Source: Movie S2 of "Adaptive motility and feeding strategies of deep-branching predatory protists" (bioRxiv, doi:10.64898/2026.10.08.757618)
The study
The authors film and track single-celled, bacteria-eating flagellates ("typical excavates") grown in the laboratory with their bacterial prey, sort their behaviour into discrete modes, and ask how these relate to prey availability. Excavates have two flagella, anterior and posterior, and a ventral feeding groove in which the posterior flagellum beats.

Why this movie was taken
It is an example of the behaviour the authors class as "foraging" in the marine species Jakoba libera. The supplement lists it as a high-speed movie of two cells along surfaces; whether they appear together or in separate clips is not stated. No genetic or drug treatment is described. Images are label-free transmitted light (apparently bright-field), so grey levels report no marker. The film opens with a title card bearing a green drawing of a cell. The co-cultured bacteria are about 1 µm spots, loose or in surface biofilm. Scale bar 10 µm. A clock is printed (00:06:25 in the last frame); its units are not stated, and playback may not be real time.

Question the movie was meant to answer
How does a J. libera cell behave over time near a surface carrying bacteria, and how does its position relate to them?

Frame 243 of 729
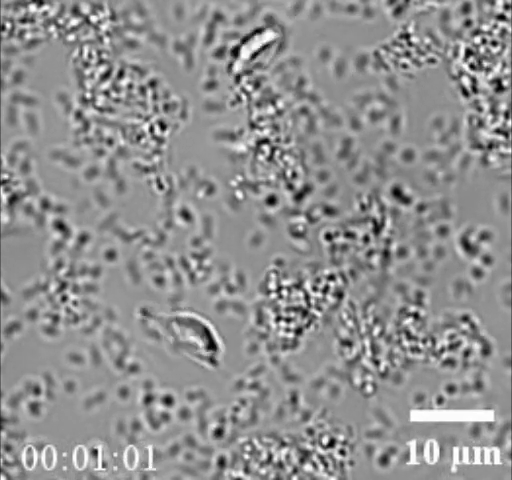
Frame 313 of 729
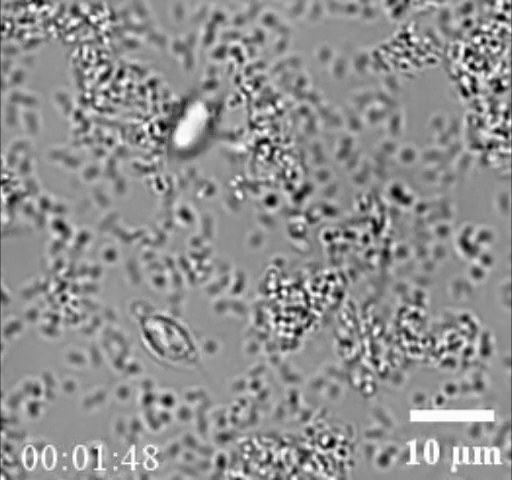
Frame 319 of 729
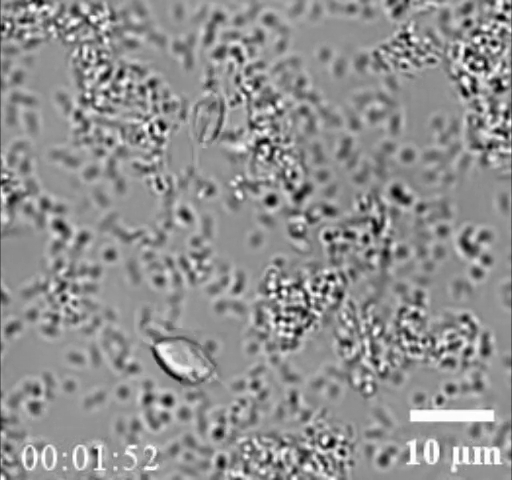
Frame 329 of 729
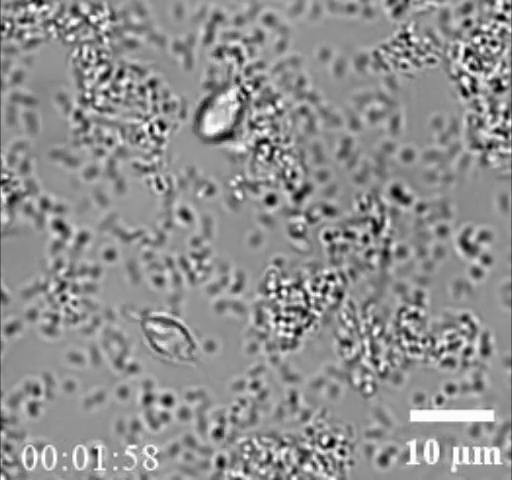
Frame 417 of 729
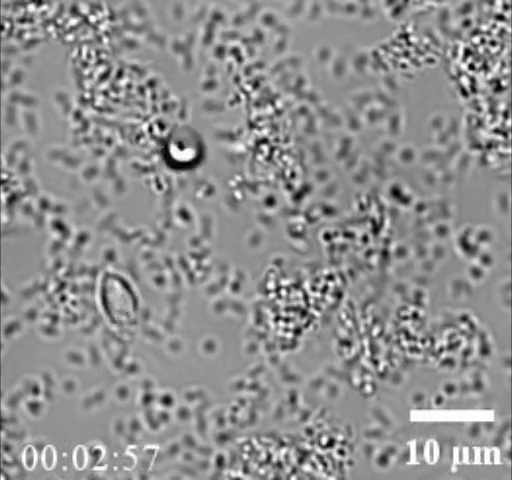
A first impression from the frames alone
The resting cell may slide between two fixed points, one at each flagellar end. Seen: the cell repeatedly occupies nearly the same rest position (frames 271, 292, 313, 329) and is displaced toward its rear in frames 209, 243, 250, 333 and 354. By eye on the contact sheets, the end of its anterior projection in the displaced views falls at about the same place each time. The rear of the displaced body lies near where the fine posterior thread ended at rest. By frames 375-396 the body has moved forward over the place the anterior projection had reached. Inference: the cell may be held at both ends, with body position set by which flagellum pulls, and may advance by moving up to its anterior contact. A posterior tether alone would not predict a fixed anterior end point. Alternative: the apparent anterior end point is a surface bacterium that the filament happens to overlap.

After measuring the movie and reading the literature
Cell moored by a folded flagellum, not two points
A bacteria-eating cell that darts back and forth over one spot is probably moored by a front flagellum folded back on itself: the apparent front anchor is the fold, which moves about half as far as the body.

The half-amplitude result below comes from one cell, and our attempt to repeat it in Movie S1 failed because tracking was poor (slopes 0.20-0.73). No image shows adhesion directly.

Jakoba libera feeds while held to a surface by its anterior flagellum. The first reader proposed that a cell in the foraging movie slides between two fixed points, one at each flagellar end. The sliding is real; the front point is not fixed.

After removing drift and a cell-free background, a dark knob is seen ahead of the cell. The body repeatedly moves rearward and returns; the knob follows at half the distance, slopes 0.53, 0.49 and 0.49 in three epochs. Of 29 large body steps, 27 had ratios of 0.35-0.65, none looked like a fixed point and two were above 0.8. Displaced views suggested a fixed point partly because a bacterium sits where the knob then lies.

One half is what a folded tether predicts: if a flagellum of constant length runs forward, turns and returns to a stationary contact, the turn moves half as far as the body. Frame 353 shows two parallel limbs and 297 an open loop. A third faint fibre, distinct from the posterior thread, lies behind the resting cell, is absent before and after, and trails the departing cell. Body centre to knob to fibre end sums to 16.0-17.5 µm in six of six epochs; less half a body this is close to the 13.4 +/- 1.3 µm anterior flagellum in Table S2. In one epoch the sum was no steadier than one limb alone, and a blind search for the anchor failed.

The fold is also seen by eye in the upper cell (367, 371, 377, 389), so in two of two cells, and in a later episode where the flagellum arches forward and returns beside the body toward bacteria. Half-slope was not measured in these.

The posterior thread ends near one place in most resting frames to 305, then travels with the cell, so a lasting rear anchor at that thread is not shown.

Seen: fold, proportional motion, trailing fibre. Inferred: that the fibre is the returning limb and its end is attached. Untested: which flagellum pulls, and any benefit. Frames are about 1.3 clock units apart, so the reported 70 ms beat is unresolved.

The source paper reports the anterior tether in feeding cells and draws foraging cells unattached; Fig. S4 is only an MSD. We did not find the fold there. The likeliest earlier description could not be opened.

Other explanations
(a) Two fixed points, one at each flagellar end: anterior part contradicted at the knob (0 of 29 large steps with ratio below 0.2); posterior thread later travels with the cell. A transient posterior contact in about 229-305 is not excluded. About 5%.
(b) The end point is only a surface bacterium: one is there, but the knob survives background subtraction and moves. It explains the impression of fixity. About 2%.
(c) Bend of an actively beating tethered flagellum, with no stationary return limb: S1 shows such bends and beating at about 14 Hz is unresolved here. Half slope would be coincidence. About 12%.
(d) Third fibre is mucus, a retraction thread or an extra flagellum: not excluded by bright field; the length sum argues against it. About 8% for the fibre, and it would leave the slope result standing.
(e) Drift, focus or splice: corrected drift is smooth and fixed bacteria do not jump. Under 1%.

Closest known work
Nearest opened: the source preprint (10.64898/2026.10.08.757618, passages read): same anterior tether and oscillation, in feeding cells; it does not describe a folded tether or its geometry, and draws the foraging cell unattached.
PMC12423646 (opened, passages): reviews flagellates attaching by one flagellum while foraging; no half-amplitude fold in those passages.
PMC13128348 (opened by word search only, no match): excavate-like hunters of eukaryotes.
PMC11145212 (Suzuki-Tellier et al. 2024, the likeliest prior description): not in the open collection, not read.
Left as new, on this limited search: the folded geometry and half-amplitude motion of the tether during a stay labelled foraging.

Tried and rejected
Fixed anterior point: rejected by slope. Bacterium as the whole explanation: rejected by background subtraction. Anchor search by constant length: no unique solution, best near the grid edge. First fibre-end rule gave a false end in 255-293 (L 13.7 µm); one rule clear of the halo was then applied to all epochs; in 335-349 the end still depends on threshold (x 205-214). S1 bend tracking: slopes 0.73, 0.58, 0.30, 0.31, 0.23, tracker jumps along the flagellum. Posterior-tip tracking saturated. Third fibre as posterior flagellum: rejected, both seen together.

